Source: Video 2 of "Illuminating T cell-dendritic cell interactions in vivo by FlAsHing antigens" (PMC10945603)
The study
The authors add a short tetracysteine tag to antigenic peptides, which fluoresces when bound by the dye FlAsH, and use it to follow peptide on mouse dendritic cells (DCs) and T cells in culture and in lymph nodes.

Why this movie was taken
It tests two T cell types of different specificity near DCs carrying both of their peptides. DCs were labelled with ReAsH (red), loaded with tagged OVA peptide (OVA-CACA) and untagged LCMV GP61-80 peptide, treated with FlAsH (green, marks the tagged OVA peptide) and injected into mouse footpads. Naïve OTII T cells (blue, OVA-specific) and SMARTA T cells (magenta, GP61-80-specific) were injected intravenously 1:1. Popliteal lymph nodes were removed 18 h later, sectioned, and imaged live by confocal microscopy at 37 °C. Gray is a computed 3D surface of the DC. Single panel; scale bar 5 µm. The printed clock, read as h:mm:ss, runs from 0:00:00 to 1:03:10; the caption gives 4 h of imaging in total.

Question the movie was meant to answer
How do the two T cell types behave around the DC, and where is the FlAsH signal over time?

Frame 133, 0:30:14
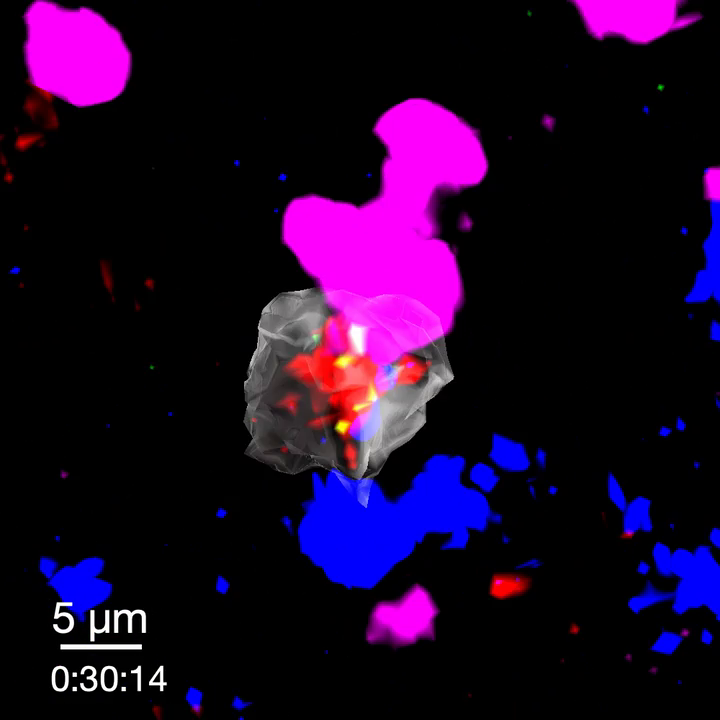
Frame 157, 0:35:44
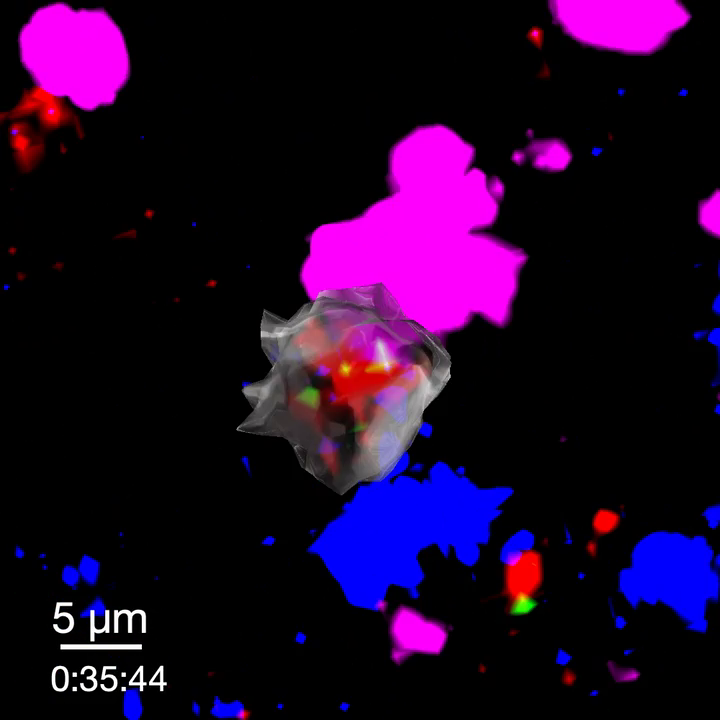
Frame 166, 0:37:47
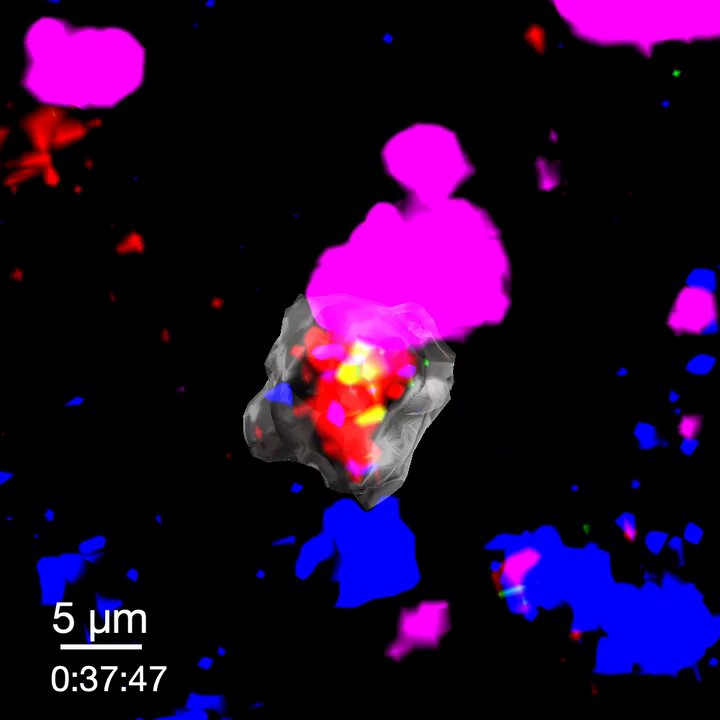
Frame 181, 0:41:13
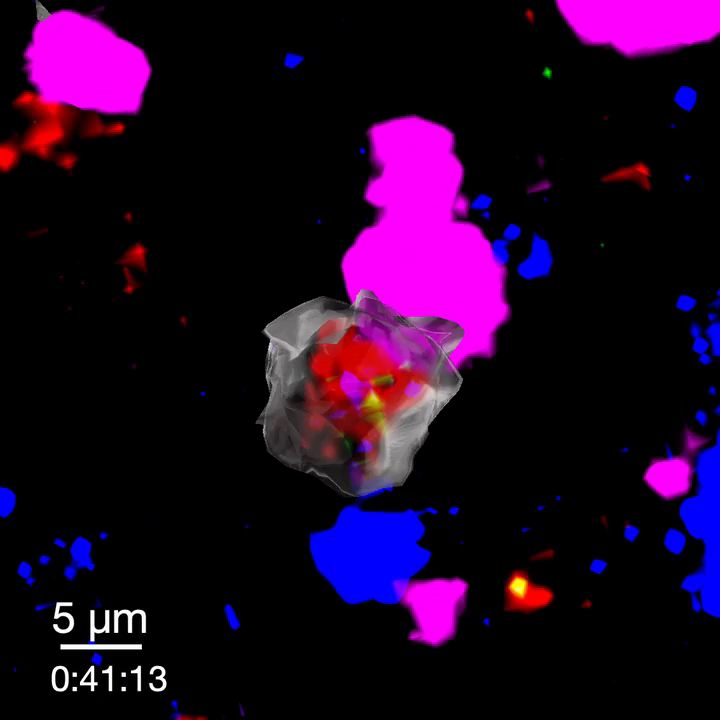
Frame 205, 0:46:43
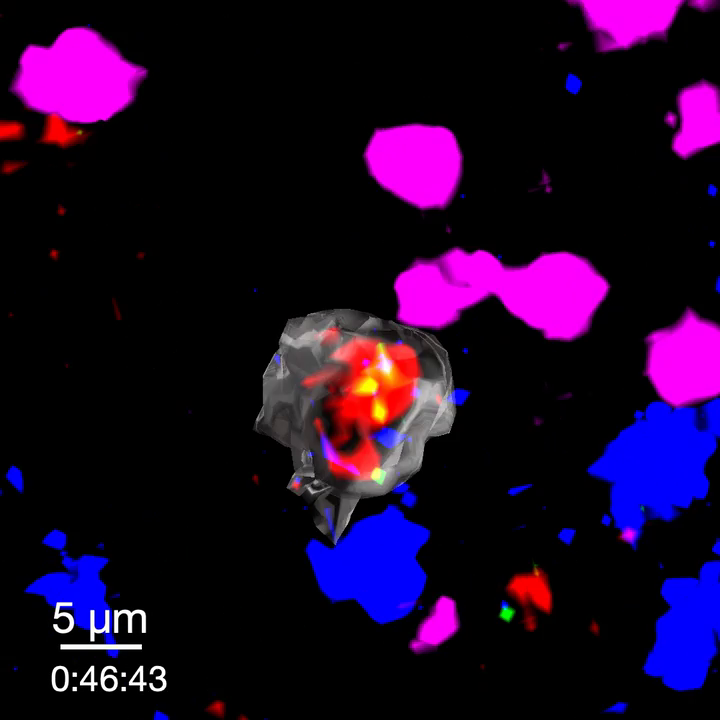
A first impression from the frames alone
T-cell-channel puncta recur inside the DC, suggesting material passing from T cell to DC. The frames show compact OTII-channel puncta, and puncta displayed like SMARTA, inside the DC outline away from any T cell body. A few occur early (0:13:04, 0:17:11, 0:23:21). They look larger or more frequent later (0:37:47, 0:39:09, 0:48:05, 0:51:31, 0:55:38) and remain at 1:03:10, after the SMARTA cells have left. The merged display is ambiguous: OTII signal over ReAsH looks the same as SMARTA signal, so many apparent SMARTA puncta may be OTII-channel puncta lying on ReAsH. It is established that T cells can release synaptic vesicles or membrane into antigen-presenting cells. Inference: the DC may be taking up T cell material, the reverse of the transfer this assay was built to find. DC autofluorescence, channel noise (OTII-channel specks are scattered across the field), embedded fine protrusions and depth overlap are strong alternatives.

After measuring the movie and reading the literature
Blue specks inside a dendritic cell outline
In one filmed dendritic cell, specks in the colour of the OVA-specific T cells become more common inside its outline over an hour, but the flattened, saturated picture cannot tell swallowed T cell material from T cell edges lying over the cell, from the cell's own glow, or from scattered background.

The deciding tests (z position, single channels, DCs without T cells, a second DC) cannot be run on this movie, so T-to-DC transfer is untested here. What follows concerns one DC in one movie.

The file holds 93 distinct images, each repeated three times. OTII-coloured specks cover 0.5 % of the DC outline in the first sixth and 2.8 % in the last; the far field also rises, from 0.7 to 1.2 %. The DC rise survives restriction to bright-rendered frames (rho 0.49) and to the lower DC, largely clear of SMARTA cells (0.6 to about 5-6 %). In the late half, 44 of 47 frames exceed the median of DC-shaped masks placed elsewhere, but only 15 of 47 reach the 95th percentile; in the early half, 35 of 46 and 3 of 46. So the first reader saw a real increase in the display, modest frame by frame. Separate "SMARTA puncta" are not established: OTII signal on ReAsH is also magenta.

What are the specks? They are densest near the OTII cell (5.4-7.0 % late within 100 px; 1.5-2.0 % beyond 60 px, against 0.7-1.1 % outside), and up to 29 % connect to it. In some frames blue runs into the outline at the tip. T cell edges over the contact predict this; so does transfer. Against simple overlap, blue does not follow the DC-OTII gap frame by frame (rho -0.09, n=93) and follows OTII area beside the DC only weakly once time is removed (0.18), while the time trend remains (0.46). That leaves room for slow accumulation or for rising DC autofluorescence.

Blue is commoner on ReAsH than off it, but ReAsH objects outside do not clearly rise. In Video 1 the whole DC shows T-cell display colour away from OTII cells (115 vs 1.2, 40 of 40 frames), with other optics and DsRed; T-cell colour in these merges is therefore weak evidence of T cell material. Punctum persistence is undecided: blue is near shuffled, magenta slightly above, and FlAsH puncta fail the same test.

The paper reports only DC-to-T transfer; its 60 min still (Fig 5d) shows the patches without comment. The nearest opened work, PMC6128830, already finds OTII TCR on DCs after cognate peptide in vivo; PMC6037695 shows vesicle DNA transfer in vitro. Only live tracking would be new.

Verdict: contact overlap about 40 %, DC signal 30 %, transfer 20 %, background alone 10 %. The deposited z-stacks and DCs without T cells would decide.

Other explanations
1. DC autofluorescence or channel crosstalk, about 30 %. For: P(blue on red) exceeds P(blue off red) in every epoch (0.063 vs 0.009 early, 0.209 vs 0.078 late), which could also reflect DC thickness; the time-driven rise independent of OTII contact fits slow light-induced or stress-related autofluorescence; 405 nm excitation; Video 1's DC shows T-cell-display colour throughout, though two-photon and DsRed. Against: red objects outside do not clearly rise (0.073, 0.065, 0.104, 0.055, 0.072, 0.044); blue is densest at the OTII end; late DC blue and red are not positively correlated after removing the mean map (-0.42; partly forced, because that mask also reclassifies red pixels).
2. Real transfer of dye-labelled OTII material, about 20 %. For: accumulation with time, larger than elsewhere, contact-facing gradient, mostly unconnected specks, precedent (PMC6128830, PMC6037695). Against: no demonstrated persistence or inward movement, no z, one DC, no no-antigen control; only 15 of 47 late frames reach the shifted 95th percentile.
3. Scattered specks and noise alone, about 10 %. For: far field also rises; 32 of 47 late frames lie within the shifted-mask 95 % range. Against: 44 of 47 late frames exceed the shifted median.
4. SMARTA-derived material: cannot be separated in this display; no independent evidence.

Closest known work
Nearest, PMC6128830 (opened): OTII CD4 T cells leave TCR-rich microvillus particles on antigen-bearing APCs, and TCRbeta appears on DCs from draining nodes of OTII mice after the cognate MHC-II peptide. Same: OTII, OVA323-339, DC, lymph node, direction. Differs: flow cytometry of TCR on the surface, no live imaging of a T-cell dye in a DC. What would be left as new is only live tracking of such material in the node, which this movie does not establish.
PMC6037695 (opened): OT-II T cells pass exosomal mitochondrial DNA to DCs in antigen-driven co-culture; in vitro, different cargo and scale.
PMC6748831 (opened): helper T cell synaptic ectosomes made on bilayers induce maturation of human monocyte-derived DCs.
PMC7614748 (abstract only): CTL ectosomes endocytosed by target cells.
Busch 2008, J Immunol: seen only as a reference title in PMC6128830; not found by search, not read.

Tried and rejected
My first reading that the rise follows closing of the OTII gap: rejected by the frame-level test (rho -0.09), and the probability of contact overlap was lowered from 55 to about 40 %. Unregistered lag correlation: no information, ReAsH failed too. ReAsH-registered lag correlation: red 0.51-0.62, green 0.07-0.19, blue -0.02 to 0.09, red with little decay, so static shape and not a persistence proof. Next-frame hit test: blue near shuffled, magenta slightly above, FlAsH also fails, so undecided. Dim/bright surface rendering: not the cause of the rise. SMARTA leaving and uncovering the DC: the rise is also in the lower DC. Display gain: speck peak 200 to 205, OTII saturation 0.80-0.83, no large change. Checks returned nothing; redone as checks.

